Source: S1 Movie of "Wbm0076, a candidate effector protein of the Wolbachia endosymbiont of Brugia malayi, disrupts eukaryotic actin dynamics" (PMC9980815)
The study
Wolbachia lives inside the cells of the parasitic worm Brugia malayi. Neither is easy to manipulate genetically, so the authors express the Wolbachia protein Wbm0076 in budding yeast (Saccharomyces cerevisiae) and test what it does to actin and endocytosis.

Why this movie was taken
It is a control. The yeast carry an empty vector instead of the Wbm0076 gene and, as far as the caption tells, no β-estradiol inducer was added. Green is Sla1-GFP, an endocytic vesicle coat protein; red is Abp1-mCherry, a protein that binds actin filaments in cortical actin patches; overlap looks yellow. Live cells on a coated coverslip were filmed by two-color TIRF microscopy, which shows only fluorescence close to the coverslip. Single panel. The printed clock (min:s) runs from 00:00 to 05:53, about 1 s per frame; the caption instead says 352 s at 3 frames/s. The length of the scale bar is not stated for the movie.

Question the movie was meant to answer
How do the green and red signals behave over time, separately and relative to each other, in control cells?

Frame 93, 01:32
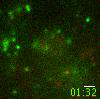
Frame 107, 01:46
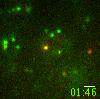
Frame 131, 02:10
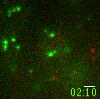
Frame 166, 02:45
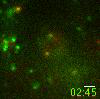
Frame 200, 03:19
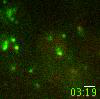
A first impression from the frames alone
One coat persists for about four minutes, then carries actin for 40 s or more without clearing. Seen: a Sla1 spot keeps nearly the same position from about frame 93. It becomes very bright and broad after about frame 200, gains Abp1 by about frame 309, overlaps strongly by frame 313, and still holds both proteins at frame 354. Central sites keep Abp1 for roughly 15-25 s and then clear. Known: Sla1 joins in the tens of seconds before internalization, and yeast lacking the uncoating kinases Ark1 and Prk1 keep coat and actin in persistent clumps. Inference: in this control the late delay seems to affect disassembly or inward movement, as well as actin triggering. Membrane pinned to the coated coverslip, weak local kinase activity, oversized or merged coats, or a different cell state could explain it.

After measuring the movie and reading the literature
Slow endocytic spots in a control movie
In untreated control yeast, one endocytic spot waited minutes before actin arrived and was still present when the film ended; the one comparable neighbouring spot was also slow but did clear, so the film shows slow endocytosis and cannot show that the coat fails to come apart.

What cannot be decided comes first: the spot in question is never seen to clear or fail. The file stops 46 s after its Abp1 half-rise. A longer film, cell outlines and a scission marker are needed and do not exist here.

The long wait is real. The Sla1 spot is tracked from frame 57 to 354 and stays above half-maximum for 239 frames. Abp1 rises after frame 302 while green is flat, so it is not bleed-through. The abrupt brightening near frame 200 is a focus or tilt change shared by several left-edge spots, and the spot is no broader than other bright spots.

By one rule, waits of at least 100 s before Abp1 occur at 2 left-middle sites, 0 of 14 central events and 0 of 10 top-left events. Of the 2, one clears and one is cut off. The one that clears still held 81% of its green and 85% of its red at 44 s, then fell to 30% and 36% by 60 s. The resemblance is not exact: its red rises more slowly and has an early foot. Two things count against a tidy story. The target's final fall is mostly shared with neighbouring spots lacking actin, so it is not proof of clearing. And two further left-edge coats, LU and TL, had not cleared by the end.

The Abp1 phase is longer at these sites: 55 s, and at least 44 s, against a central median of 16.5 s. It is also longer in the top-left group (31.5 s), so the centre is the fast group in this movie. Published wild-type Abp1 is 13 +/- 3 s and Sla1 36 +/- 7 s. The reader's 'late delay' is therefore supported at two sites; failed disassembly is not shown, and kinase loss is an unneeded explanation.

The pattern is common in S3, the uninduced Wbm0076 plasmid (13 of 31 detections, 10 clearing, some duplicates), rare in S2 (1 of 29) and absent in S4 (0 of 10). The paper reports longer residence in S3 but presents S1 as normal, following the central cell; S1 Methods adds nothing. With one movie per condition, cell-to-cell variation could contribute to that difference (inference).

The nearest known result is slow, irregular site maturation in wild-type mother cells, with an unchanged actin phase. What is left as new is small: two sites, one compressed and clipped movie, cause untested.

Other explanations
1. Failed or abnormally persistent disassembly, as without Ark1/Prk1 (about 12%). For: both proteins present at the end, no independent sign of clearing. Against: LL clears; no clump grows. Needs kinase mutants or a longer film; cannot be run.
2. Several merged or serial coats in one spot (about 30% as a contributor, not exclusive). For: amplitude and width grow; a small red bump at 184-188; S2 shows serial pulses at one position. Against: no green gap beyond the shared focus dip, one smooth late Abp1 pulse. Needs super-resolution; cannot be run.
3. Focus or tilt (about 90% for the step at 199-201; under 5% for the multi-minute presence). It also affects much of the final fall.
4. Membrane pinned to the coating (about 15%, untested). All cells share the coating; needs non-adherent membrane, which is not filmed.
5. The centre is the unusually fast cell (about 25%, compatible with the main reading). For: top-left (31.5 s) and the two right events (24, 34 s) are also slower than the centre. Against: published Abp1 is 13 +/- 3 s, so the centre is near normal.
6. Bleed or compression posing as target Abp1 (under 3%): red rises about 3-fold while green is flat, and it survives all three bleed factors.

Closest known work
Nearest opened: PMC11451990: wild-type mother cells have slow, irregular sites, some Sla2 patches lasting a full 3-min movie. Same: long wait before actin in some wild-type membrane. Differs: Sla1 stays about 25-28 s and the actin phase (Myo5) is unchanged. Left as new: two sites in one movie where a long Sla1 wait goes with a long Abp1 phase, without a mutation. It cites Pedersen 2020 (PMC7545360), not in the open collection.
PMC4775215 (opened): normal Sla1 36 +/- 7 s, Abp1 13 +/- 3 s; phosphorylation-blocked Pan1 gives persistent actin clumps, not seen here.
PMC13715591 (opened): loss of Ldb17 lengthens Sla1 and fimbrin patches that still internalize; a mutant.
PMC11185954 (opened): wild-type-like MYO5 diploids internalize about 0.95 of sites; myo5 loss lengthens Sla1 and Abp1.
PMC9045820 (opened): fission-yeast protoplasts, strong hypotonic shock slows endocytosis about 25%, no stalled actin patches.
PMC10011730 (opened): Abp1 timing by TIRF; passages read say nothing of slow control cells.

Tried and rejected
Repeated frames: none. Bleed as the source of the late target Abp1: rejected. Real coat growth at 200: rejected for focus/tilt. Unusual width: rejected. Hidden earlier internalization near 186: weak bump in poor focus, not supported. My own claim that the target was visibly clearing: withdrawn, decline mostly shared with LU and TL. My own pooled left-versus-centre p=5e-5: withdrawn as evidence about this cell, because 8 of 10 'left' sites were top-left; split by group, left-middle has too few reliable sites for a test, and top-left differs from centre (p=5e-5) but its events are not independent. Searches for coating-induced stalling or multi-minute wild-type Sla1 gave no direct match.

